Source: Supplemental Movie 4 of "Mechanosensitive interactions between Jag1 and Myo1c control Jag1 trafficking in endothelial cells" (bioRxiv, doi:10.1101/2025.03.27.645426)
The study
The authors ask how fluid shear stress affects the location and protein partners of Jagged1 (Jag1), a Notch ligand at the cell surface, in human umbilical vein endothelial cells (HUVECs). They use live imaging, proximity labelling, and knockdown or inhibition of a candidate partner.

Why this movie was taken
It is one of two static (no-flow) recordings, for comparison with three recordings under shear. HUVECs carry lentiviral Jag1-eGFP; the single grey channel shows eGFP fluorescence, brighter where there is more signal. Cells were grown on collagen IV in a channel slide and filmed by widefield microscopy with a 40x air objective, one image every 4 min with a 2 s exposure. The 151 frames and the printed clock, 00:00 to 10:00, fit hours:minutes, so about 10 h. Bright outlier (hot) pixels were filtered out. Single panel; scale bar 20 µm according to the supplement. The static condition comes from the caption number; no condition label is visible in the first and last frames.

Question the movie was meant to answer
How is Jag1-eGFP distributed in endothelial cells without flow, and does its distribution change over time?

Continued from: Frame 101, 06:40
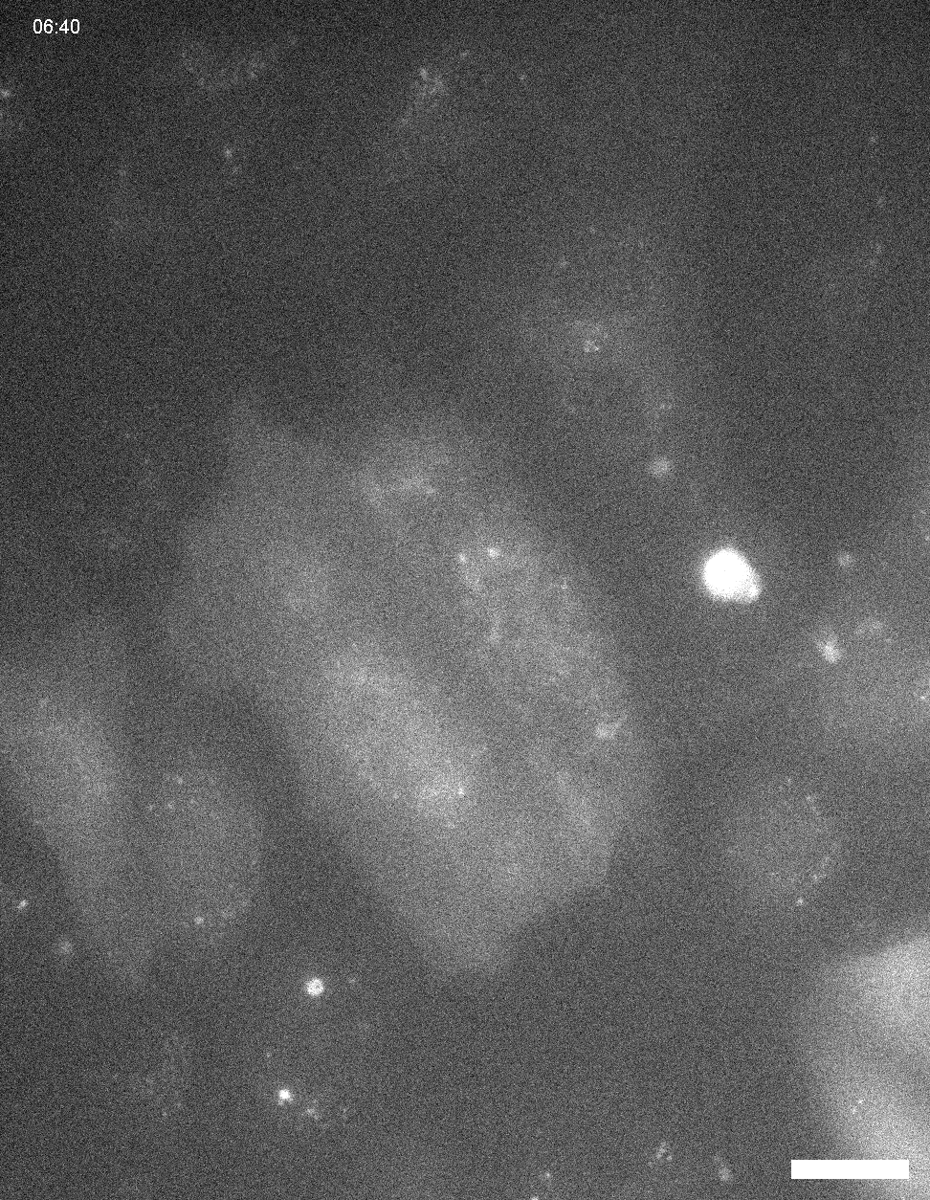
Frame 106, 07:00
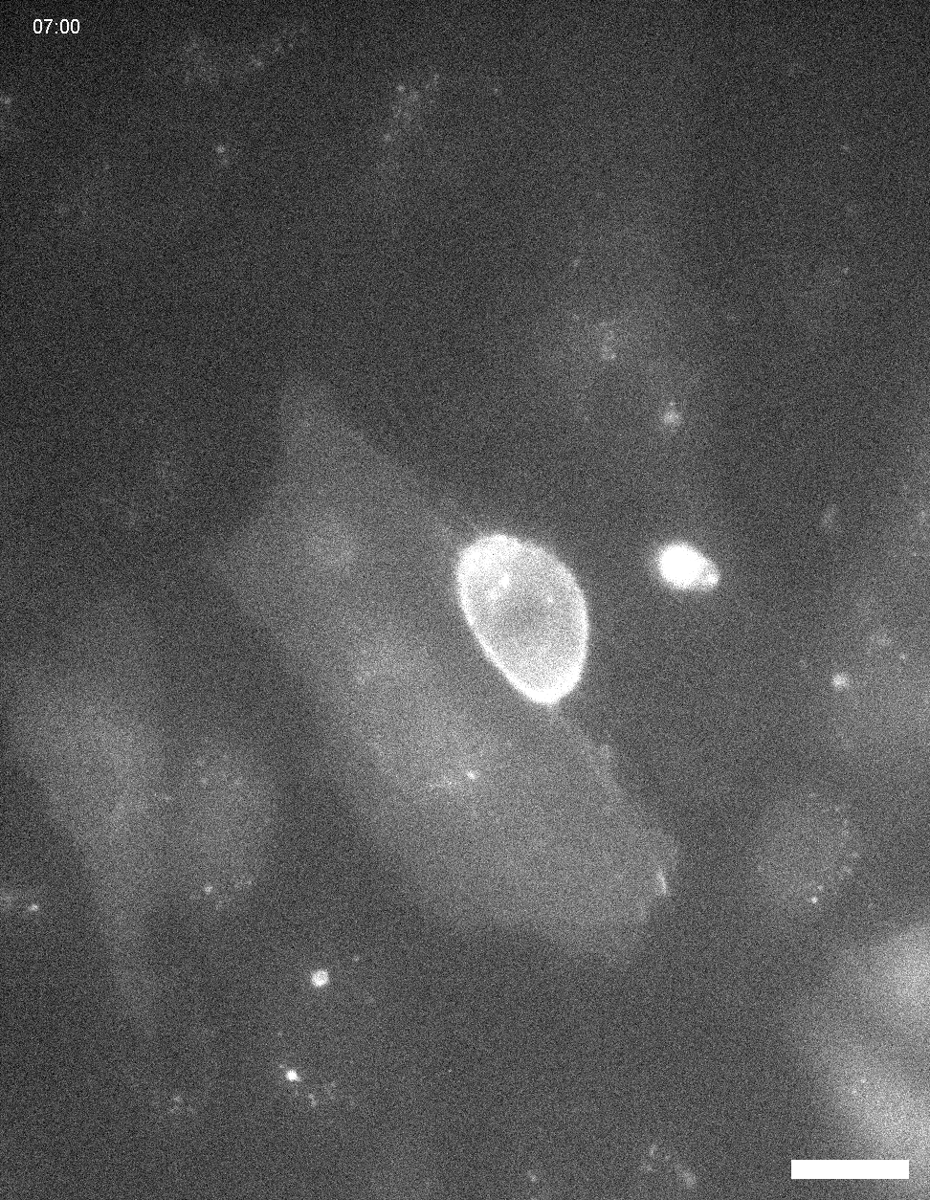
The dim neighbour detaches most of its spread area and rounds up, most likely entering mitosis. It shrinks from about 60 µm long at 06:44 to just over 40 µm at 06:48, then settles into a smooth oval of roughly 33 by 21 µm. Cortical actomyosin tension, loss of adhesions and rising osmotic pressure drive such rounding in other cells. The absence of obvious blebs or fragments argues against apoptosis, though division is not yet shown.

Its continuous bright rim appears as the cell rounds, fitting Jag1-eGFP in plasma membrane now viewed edge-on, with membrane gathered into less area. Between 06:40 and 07:00 the summed signal of the two cells and their surroundings stays within about 15% of the rounded cell's own total, so the rim mainly reflects gathered membrane; twenty minutes is also short for new synthesis. The cell's earlier dimness therefore partly reflected flatness, and my "strong expressor" label is less secure. A few internal puncta persist.

The two cells separate cleanly, with no sign of fusion. The other cell keeps a straight, spread margin, with only a short bright streak at its far corner, probably a membrane fold.

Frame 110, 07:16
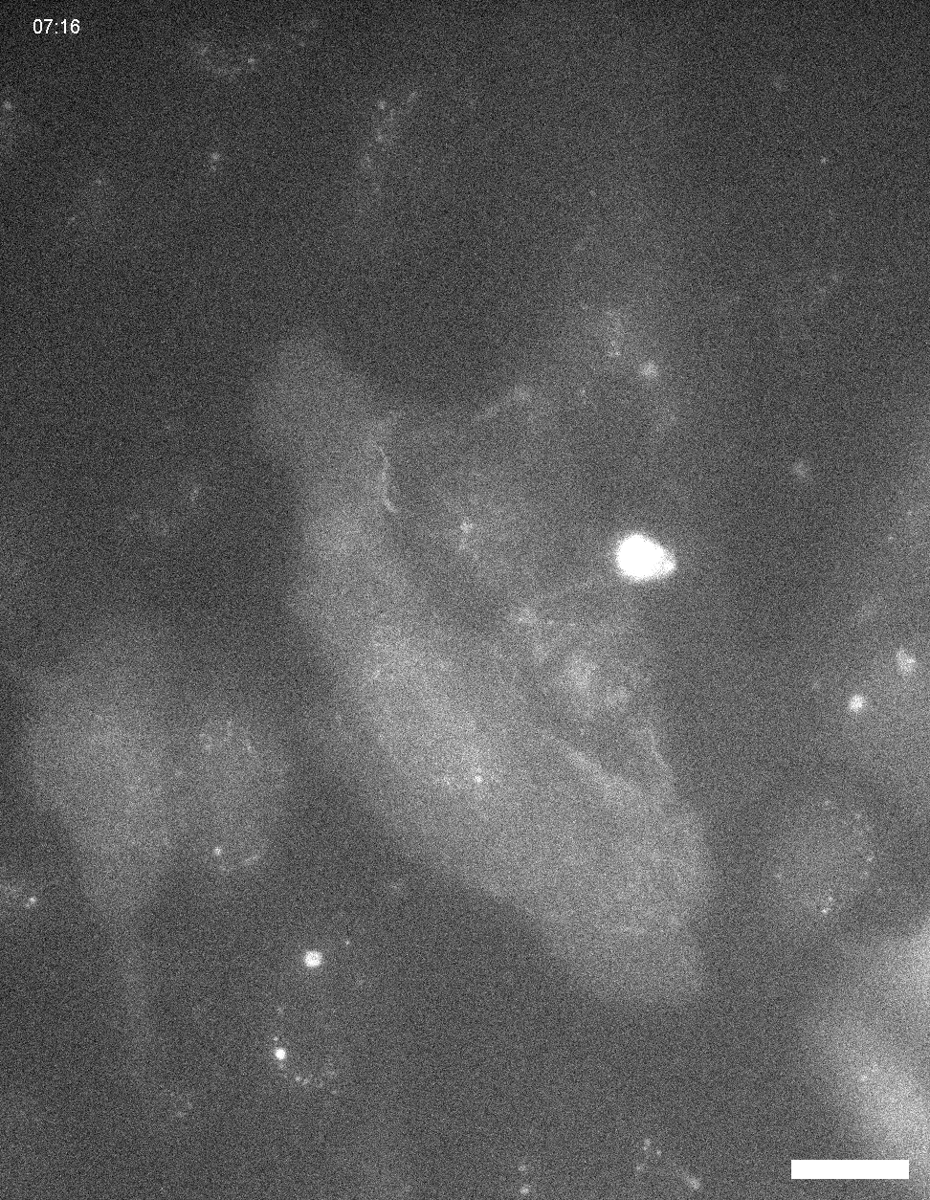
The rounded cell divides, confirming that the rounding was mitotic. It is still one oval at 07:04, but by 07:08 it has become two touching cells, each about 16–20 µm across, so anaphase and furrow ingression largely fit within 4 min. Abscission, the final cut, cannot be resolved here. Both daughters then flatten very quickly, spreading over roughly 75 µm together by 07:16. In other cells, retained integrin adhesions and retraction fibres guide such re-spreading.

The bright Jag1-eGFP rim weakens first in the upper daughter, which is already flattening at 07:08, and is gone from both by 07:12. Between those frames the summed signal of the area falls by less than a tenth of the rounded cell's total, so the loss reflects membrane spreading flat again far more than ligand degradation.

The upper daughter keeps a distinct puncta cluster, whereas the lower shows none clearly at 07:08 and mainly soft, mottled patches by 07:16. Uneven inheritance of endosomes is possible, but focus could hide puncta.

Thin bright lines appear along both daughters' margins at 07:16, including where each meets the large neighbour, either overlapping or folded membrane or new contact-associated Jag1; their persistence will matter.

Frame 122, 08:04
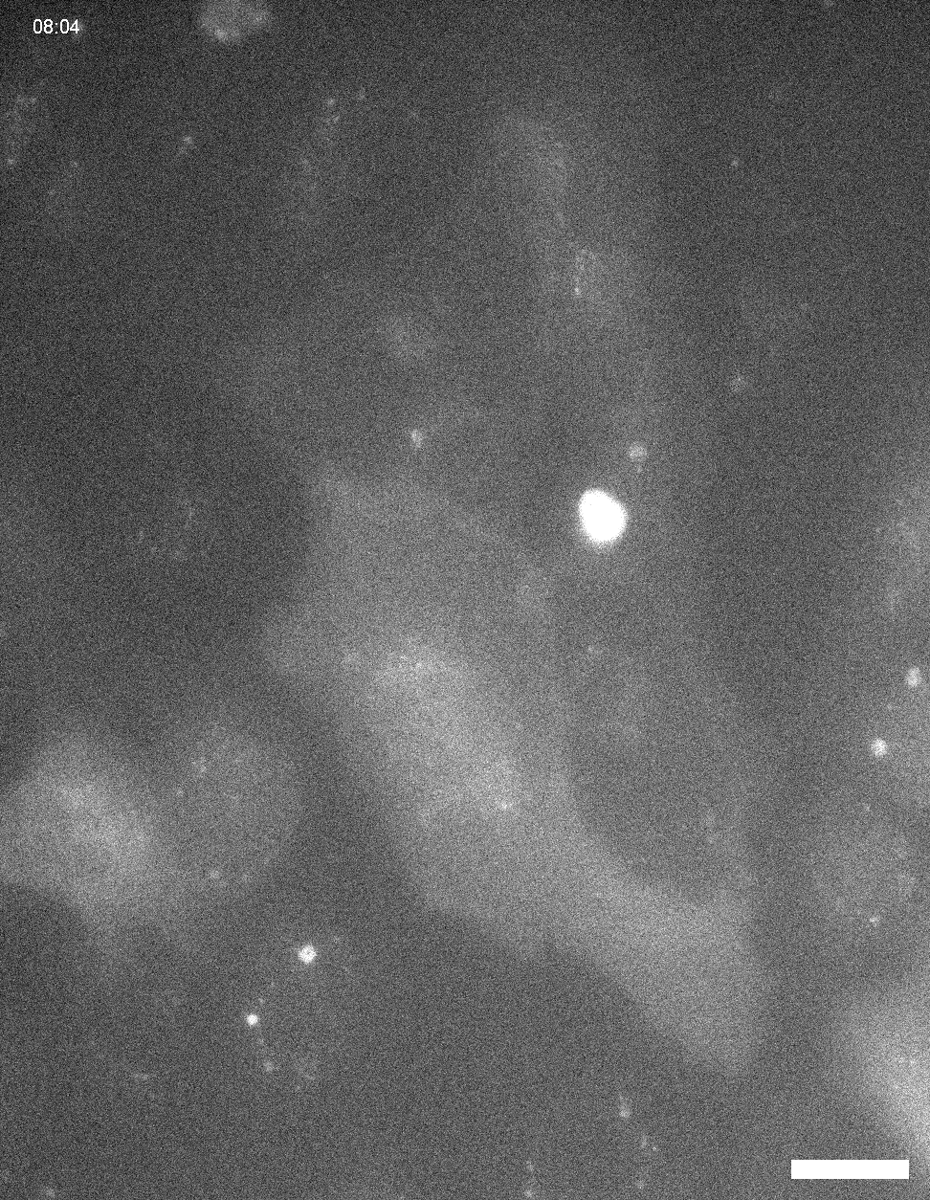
The strongly expressing cell trades one protrusion for two others, and its two newly divided neighbours flatten and move apart beside it, with no stable Jag1-eGFP enrichment. Its upper arm narrows to a tail by 07:40 and is fully withdrawn by 08:04. Meanwhile a broad front pushes between the daughters from about 07:40, and the opposite end advances about 15 µm, so the cell redirects its motility locally without flow. Loss of arm adhesion and free space as the daughters separate are plausible causes.

The upper daughter carries its puncta about 17 µm away and spreads a faint sheet toward the vacated arm. The lower daughter also shows a few small puncta near its nucleus from about 07:24, which weakens the case for unequal inheritance. Both daughters are again dim, as expected for thin membrane.

The contact line seen at 07:16 is gone by 07:24. Other lines on the daughters' margins come and go, a last wavy one appearing at 07:52 and vanishing by 08:00, favouring folds or re-spreading edges over stable junctional Jag1. The strong expressor's puncta stand out less by 08:04, but two large bright bodies nearby stay sharp, so general focus loss is not an obvious cause.

At the upper field edge a puncta-bearing strip brightens at 07:24 and draws up into a rounded body by 07:36, perhaps another rounding or dying cell.

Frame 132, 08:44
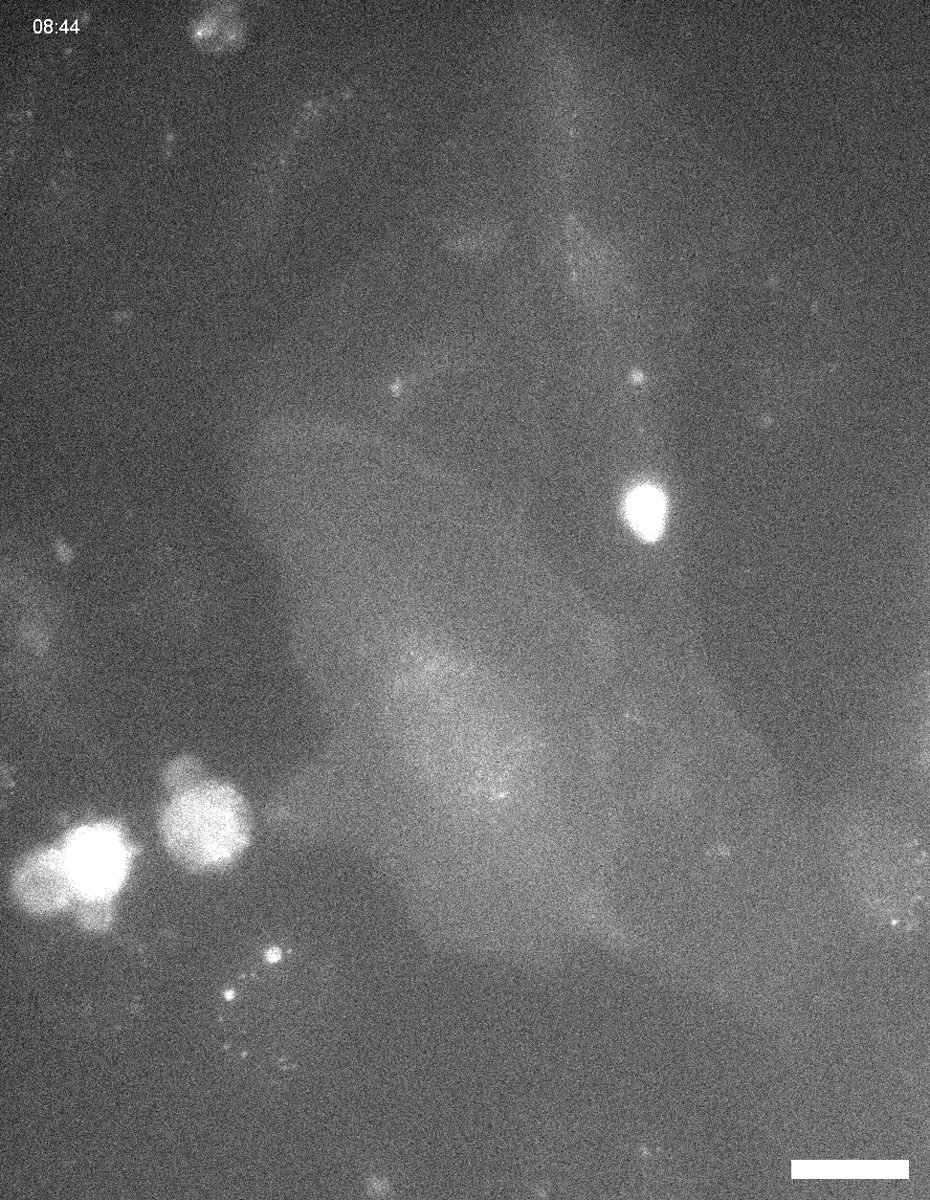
At least three endothelial cells probably undergo apoptosis within about half an hour: two adjacent cells beside the strong expressor and a thick, bright cell at the lower field edge. The first pulls in with a few round blebs at 08:08, is a crumpled mass by 08:12, has a knobbly surface by 08:16 and later carries large blebs. Its neighbour still lies flat with its perinuclear puncta at 08:24, contracts by 08:28, breaks into lobes by 08:32, and is a ball about 15 µm wide with one large bleb by 08:44. The thick cell is still spread at 08:24, but by 08:28 an intensely bright mass with detached blobs lies in its place, and this leaves view by 08:40. Unlike the smooth mitotic cell, these cells break into coarse blebs or lobes. In other cells, caspase cleavage of ROCK1 drives such forceful contraction and blebbing [PMC8087448], but no caspase marker confirms it. Collapse of the third cell well away from the pair makes a shared stress such as phototoxicity plausible. The sudden Jag1-eGFP brightness probably reflects membrane and cytoplasm packed into less area, not new ligand. The collapse at 05:36 now fits this process better.

The strong expressor thins and withdraws its lower arm while its opposite front advances about 15 µm. By 08:36 it also extends a small lobe toward the second dying cell, perhaps into freed substrate, again without lasting Jag1 enrichment.

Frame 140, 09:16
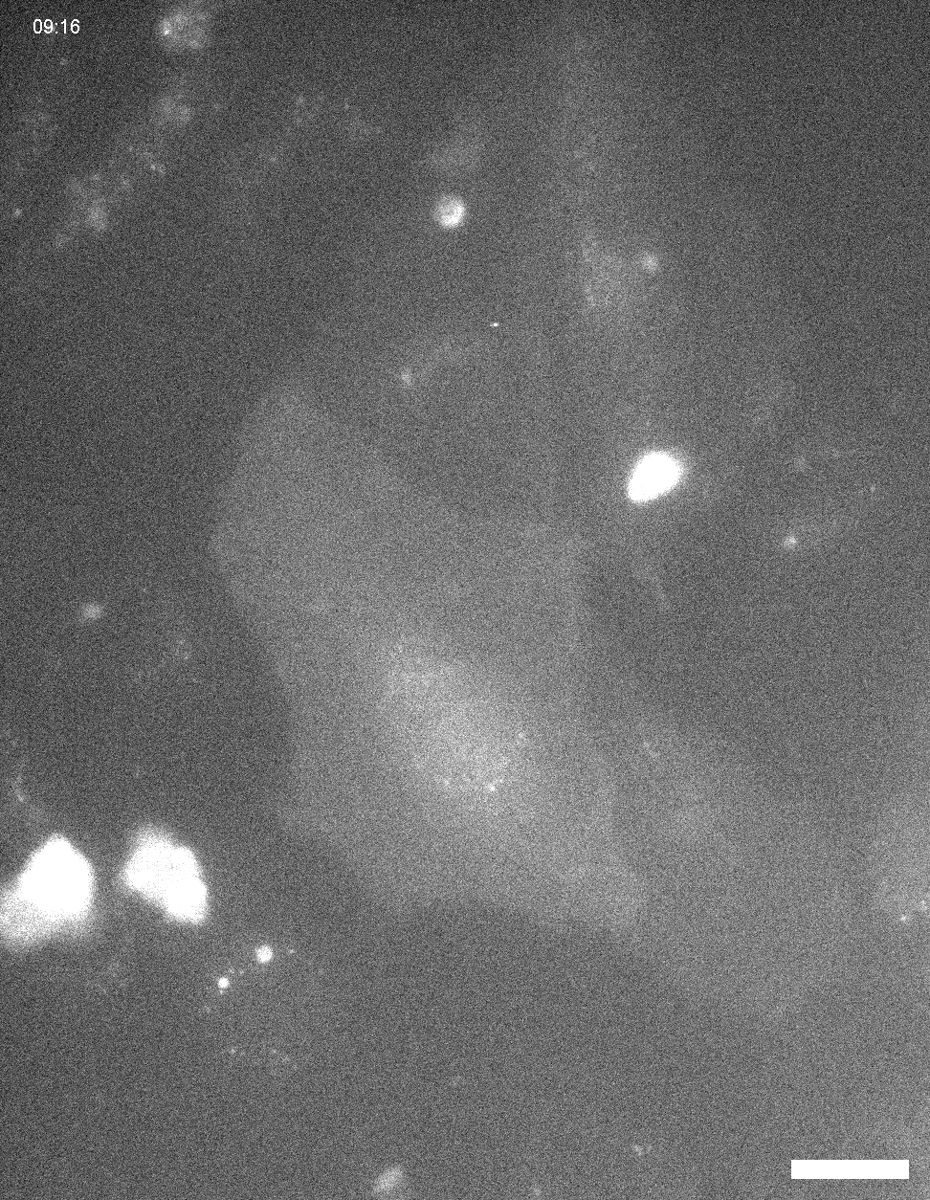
The two dying cells pass from blebbing to condensation, which strengthens the case for apoptosis. The second is still rounded at 08:48, then draws in its large bleb and becomes an angular mass by 09:00; the first also loses its distinct blebs. Both shift roughly 10 µm but stay close together, so they are probably still tethered. Their rising Jag1-eGFP signal fits further shrinkage and membrane packing, although saturation and focus prevent its use as a measure of ligand. A lobed body passes along the field edge beside them at 08:48–08:56, and a puncta-bearing cell near the upper corner brightens into a strip at 09:16, so more of the layer may be failing.

The strong expressor withdraws the lobe facing the second dying cell by 08:56, so my suggestion that it was occupying freed substrate now looks weak. Its nuclear Jag1 pool barely moves while its front narrows to a corner. From about 09:00 its opposite flank parts from the lower daughter, leaving a dark cleft and a thin streak, probably a retraction fibre or folded edge. Losing this contact leaves no Jag1 line behind. Bright round bodies at 09:08, 09:12 and 09:16, perhaps the same one, are probably drifting debris.

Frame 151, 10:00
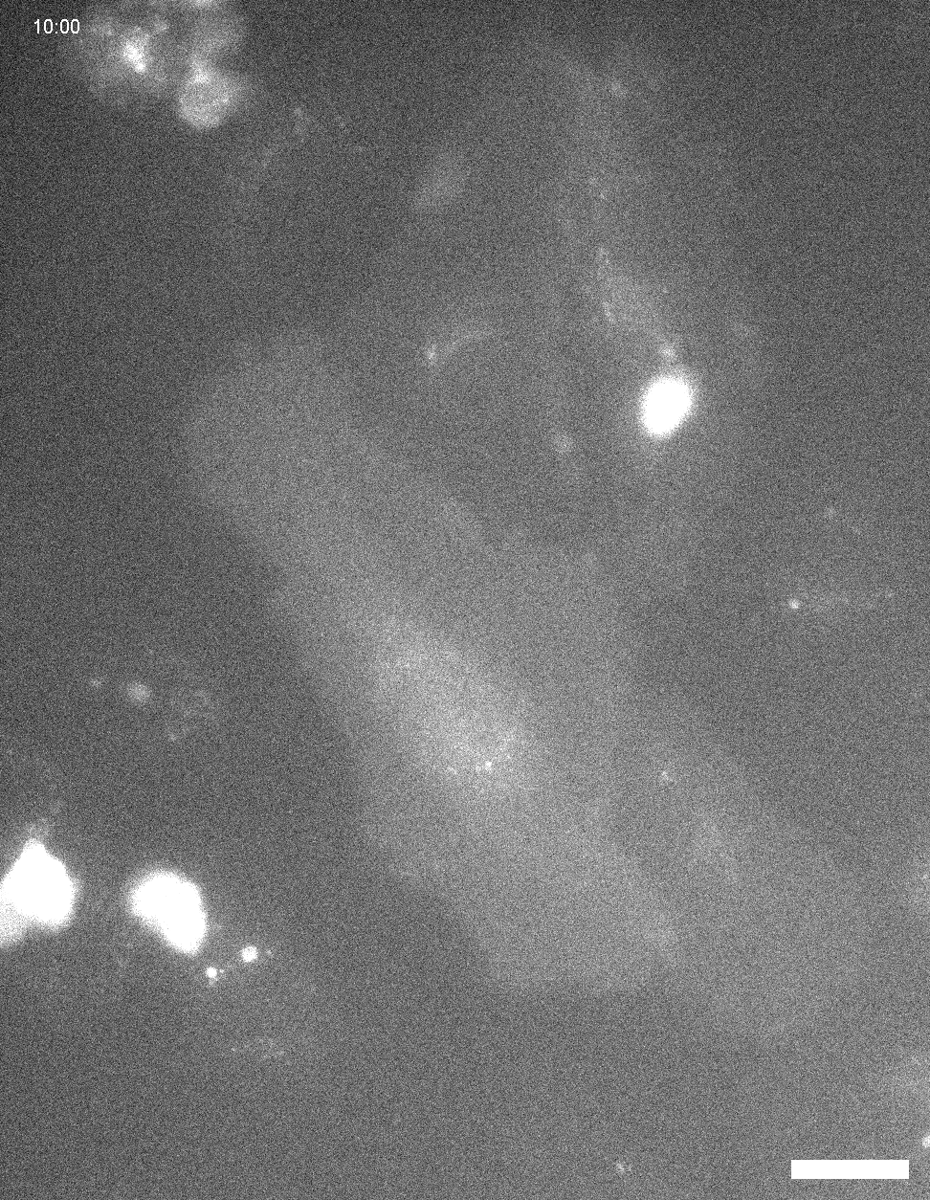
The strongly expressing cell becomes longer and narrower without flow, and its Jag1-eGFP stays unpolarised. Its narrowed upper front broadens again into a rounded lobe by 09:32 and then advances, the opposite end moves out by roughly 10–12 µm, and the lower flank away from the daughters withdraws by about as much. Rac-driven protrusion at both ends, with actomyosin contraction at that flank, probably explains this. The nuclear pool moves under 5 µm and neither end gains Jag1. The cleft beside the lower daughter largely closes by 10:00, again without a bright junctional line.

Near the upper corner, the puncta-bearing strip contracts into a rounded body by 09:32, and a second, crescent-shaped cell or fragment enters at 09:48 and crumples against it by 09:56; both are probably dying, though arriving debris is possible for the second. One of the condensed dying cells swings about 10 µm and partly back, so it is loosely tethered. The two large bright bodies of the first frame now lie only about 7 µm apart in the same puncta cluster, so they may share one cell after all.

Across ten hours, resolvable Jag1 therefore remains mainly perinuclear and punctate despite constant motility; haze could still hide a thin surface pool.

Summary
Jag1 is a transmembrane Notch ligand that cells make, send to the surface, internalise, and then recycle or degrade. In these static HUVECs, resolvable Jag1-eGFP sits mainly in puncta near the presumed nuclei, probably endosomes, lysosomes or Golgi carriers, and the puncta travel with the cells. The cells migrate in differing directions throughout. The strong expressor advances until about 04:28, then stretches into a crescent by 05:36, shortens by 06:28 and elongates again by 10:00. Its protrusions compete and retract with only brief bright patches. The large dim neighbour, which crossed the field beside it, contracts from about 06:28, rounds from 06:44, shows a continuous Jag1-eGFP rim by 07:00, divides by 07:08 and re-spreads by 07:16, losing the rim as its membrane flattens. One cell collapses at 05:36, and three more collapse between 08:08 and 08:44, probably by apoptosis; two of these condense in view by 09:16. Their sudden brightness probably reflects compaction more than new ligand. Lines at contacts are brief, mostly explained by folds or overlapping edges.

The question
The movie answers this partly. Without flow, distinct Jag1-eGFP is punctate and mainly perinuclear, over a diffuse signal that varies between cells. No spread cell shows lasting enrichment at a junction, a leading edge or one pole; 00:00, 03:12, 06:40 and 10:00 show this. Its distribution shifts locally as cells move, divide and die, but the basic pattern persists. Bright puncta in the field become gradually fewer from the start, roughly halving by 04:00 and dropping again after 08:00. Changing cells in the field could contribute and growing haze lowers contrast; large bright bodies stay sharp and the strong expressor's diffuse signal does not fall, so focus loss or bleaching alone is a weak explanation. Slow loss from endosomes cannot be judged. Widefield haze could hide a thin surface pool, and neither junctions nor organelles are marked. For contrast, in one shear recording (Movie 1) a single bright cell gathers Jag1 puncta and a brighter band toward one front between about 01:16 and 03:16, whereas sampled frames of the other static recording (Movie 5) show no such band. Other work reports that shear moves Jagged1 to endothelial junctions [PMC13440619].

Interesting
First, the mitotic cell shows a bright rim around 07:00 that vanishes by 07:12. A substantial surface pool may go unseen in flat cells. Summed signal barely changes as the rim forms (06:40–07:00) or disappears (07:08–07:12), so I am fairly confident that geometry dominates. The sum does rise before 06:40 and fall after 07:12, perhaps because very thin membrane merges with background; reduced endocytosis during mitosis is also possible. Surface-only Jag1 antibody labelling with confocal imaging and a membrane dye would separate these.

Second, the upper daughter keeps a clear puncta cluster while the lower shows none at 07:08 and only a few small puncta from about 07:24. Unequal inheritance of Jag1-bearing endosomes could bias Notch signalling between sisters. Confidence is low, with one division and one focal plane. Z-stacks of many divisions with an endosome marker and a Notch reporter would test it.

Third, cell deaths cluster late: two adjacent cells and a third well away from them collapse between 08:08 and 08:44, and more cells round or break up at the upper edge. Shared stress or phototoxicity therefore looks more likely than a signal passed between neighbours. Blebbing then condensation makes apoptosis likely, but the cause is a guess. A caspase reporter, reduced light exposure and spatial statistics on more deaths would help.

